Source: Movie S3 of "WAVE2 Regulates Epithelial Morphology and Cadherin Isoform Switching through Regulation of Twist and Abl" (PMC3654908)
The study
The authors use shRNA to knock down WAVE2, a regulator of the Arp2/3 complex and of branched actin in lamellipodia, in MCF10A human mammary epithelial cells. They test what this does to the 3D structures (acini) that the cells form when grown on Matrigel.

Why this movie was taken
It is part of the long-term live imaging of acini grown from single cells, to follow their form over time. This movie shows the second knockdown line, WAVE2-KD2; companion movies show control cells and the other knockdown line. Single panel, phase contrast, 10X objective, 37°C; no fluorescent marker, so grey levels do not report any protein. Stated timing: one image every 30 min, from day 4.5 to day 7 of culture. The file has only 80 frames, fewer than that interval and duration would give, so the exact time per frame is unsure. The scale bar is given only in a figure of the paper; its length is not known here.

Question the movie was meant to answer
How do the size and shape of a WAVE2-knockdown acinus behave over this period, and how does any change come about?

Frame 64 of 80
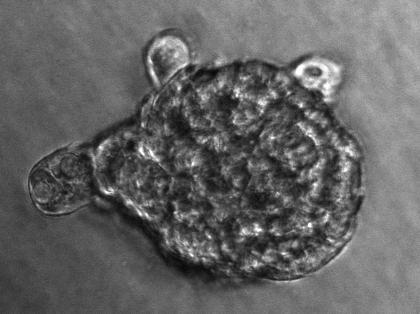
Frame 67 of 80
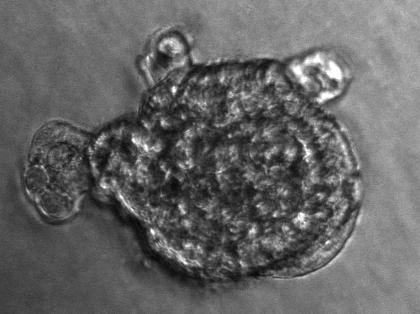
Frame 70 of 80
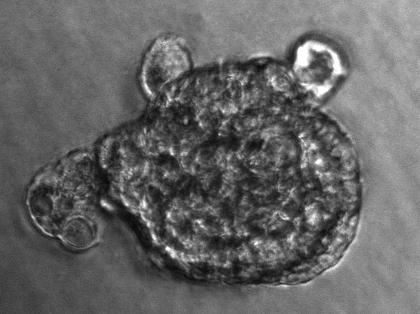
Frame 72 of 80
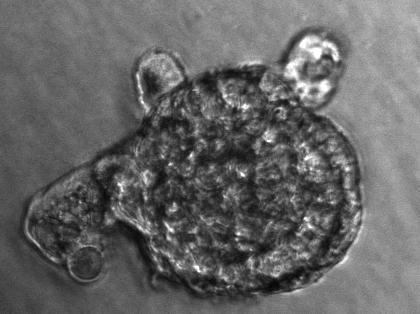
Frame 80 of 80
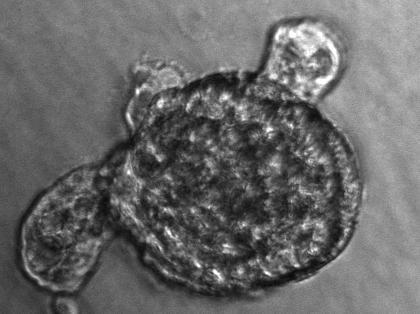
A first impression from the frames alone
A smooth sphere leaves the bud almost completely and is then taken back. Seen: a sharply outlined sphere with an even interior bulges at frame 70, stands on a narrow contact at 72-73 and is inside or behind the bud edge by 75. It lacks the coarse texture of nearby bud contents. Inference: candidates are a giant bleb healed by the cortex, a cell that fails to extrude, or a cell being engulfed (entosis). Blebbing is known to increase when branched actin is inhibited, but a bleb lasting several frames would be unusually slow since typical blebs retract within minutes; the movie cannot show whether it is one object or repeated blebs.

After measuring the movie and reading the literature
Round body bulges from bud, then is re-covered
In one of one breast-cell clusters filmed with this WAVE2 knockdown, a single cell-sized round body bulges from the tip of a side bud for five frames (roughly 2.5 to 4 hours) and is then inside the bud outline again; it was never seen fully detached, and what it is remains unknown.

What the movie cannot test comes first: without a nuclear or membrane label, faster 3D imaging or replicate acini, neither the identity of this body nor any link to WAVE2 can be decided. The evidence is one event in one acinus.

The event itself is real. In frames 69-73 a sharply ringed round body bulges from the lower tip of the left bud, and at 74 it lies within the bud outline. Its fitted radius is 17-18 px in frames 71-74. Between 73 and 74 its centre rises about 18 px while the acinus is still, and whole-field focus is steady.

The stronger wording does not hold. The body is not shown to be nearly detached: about half its rim measures as facing the medium and the rest lies broadly against the bud. That measure varies strongly with settings and underestimates two protruding controls, so a narrower join is not excluded. The body does not come from nowhere either. A round or oval profile occupies the tip at 67-68, a second contour wraps the sphere at 70, a bud edge runs beneath it at 74, and a round profile remains at 76-78. Against one unchanged object, the fitted radius is 11.5-15 px at 67-70 and 14.5-15 px at 76-78, and the fit fails at 75. Continuity is therefore inferred. The interior is smoother than the bud but more textured than background.

My preferred account, at about 40%, is a rounded cell displaced to the surface and covered again. The paper reports rounded WAVE2-KD cells and weak adhesion, and rounded or mitotic cells that leave and rejoin epithelia are known. Its size, 22-32 um, is large for one cell, and its apparent growth on emergence suits inflation, so a vacuole or small lumen and a giant or repeated bleb stay serious rivals at about 25% each. In Arp2/3-inhibited MCF10A cells large pseudopods typically last under 30 minutes; this body is present in five frames, about 2.5 to 4 hours at 30-45 minutes each. Engulfment has little specific support.

One looser parallel occurs in the same acinus at frames 5-16. Neither of two other movies shows a clear repeat, but both were only sampled, the control has small bulges, KD1 shows an outside body meeting a lobe, and the automated search failed its control. The source passages and Figure 2 do not describe or mark the event. It is a minor single observation.

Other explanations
1. Fluid-filled vacuole or small lumen bulging in the bud (about 25%). For: near-circular thin rim, smooth interior, large size, vacuolated body elsewhere on the acinus. Against: interior is phase-dark and textured above background.
2. Giant bleb or pseudopod of one cell, or repeated blebs at one site (about 25%). For: radius rises from about 12-15 to 18 px and is smaller later; Arp2/3-inhibited MCF10A make inflating ~30 um pseudopods that retract (PMC4072770). Against: those typically last under 30 min, and the blebs there are about 1 um and under 2 min, whereas this is present in five consecutive frames; the inner side of the ring is closed.
3. Entosis or engulfment (about 5%). For: ring inside the bud at 74-78. Against: probably in the bud beforehand; no vacuole gap or host cell resolved.
4. Projection: the body lay above or below and the bud slid over it (about 5%). For: 2D phase only. Against: steady whole-field focus measure; not excluded.

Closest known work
Nearest, opened by passages: PMC4072770, Arp2/3 inhibition in MCF10A increases blebs and large unstable pseudopods that retract. Same: cell line, pathway, protrusion then retraction. Differs: 2D, typically under 30 min, not a ringed sphere in a 3D bud. Left as new: only a slower, ringed, single 3D instance of unknown identity.
PMC4696517 (opened by passages): confined mitotic MDCK cells push out and daughters return; mitosis shown there, not here.
PMC8496789 (opened by passages): rounded zebrafish peridermal cells are retained and reintegrated; other tissue and gene.
PMC12324399 (opened by passages): basal reinsertion of daughters in intestinal organoids; displacement is apical.
PMC3944432 (opened by passages): TPA-induced MCF10A acinus protrusions that retract; actin protrusions, not spheres.
PMC12524069 (abstract only): entosis in MCF7 and BxPC3.

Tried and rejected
Stage jump, whole-field focus jump and repeated frames as the cause (rejected). A narrow stalk (not supported, not excluded). The first exposure control used wrong coordinates and was redone, where it showed underestimation and sensitivity to settings. Automated bump search failed its positive control, missing the visible spheres at 69-71 and 6-11, so its counts are discarded. Division of the body on return was looked for in 74-80 and not clearly seen. Searches for entosis in acini, return of protruding cells and long-lived blebs gave no closer match among the titles and openings returned.

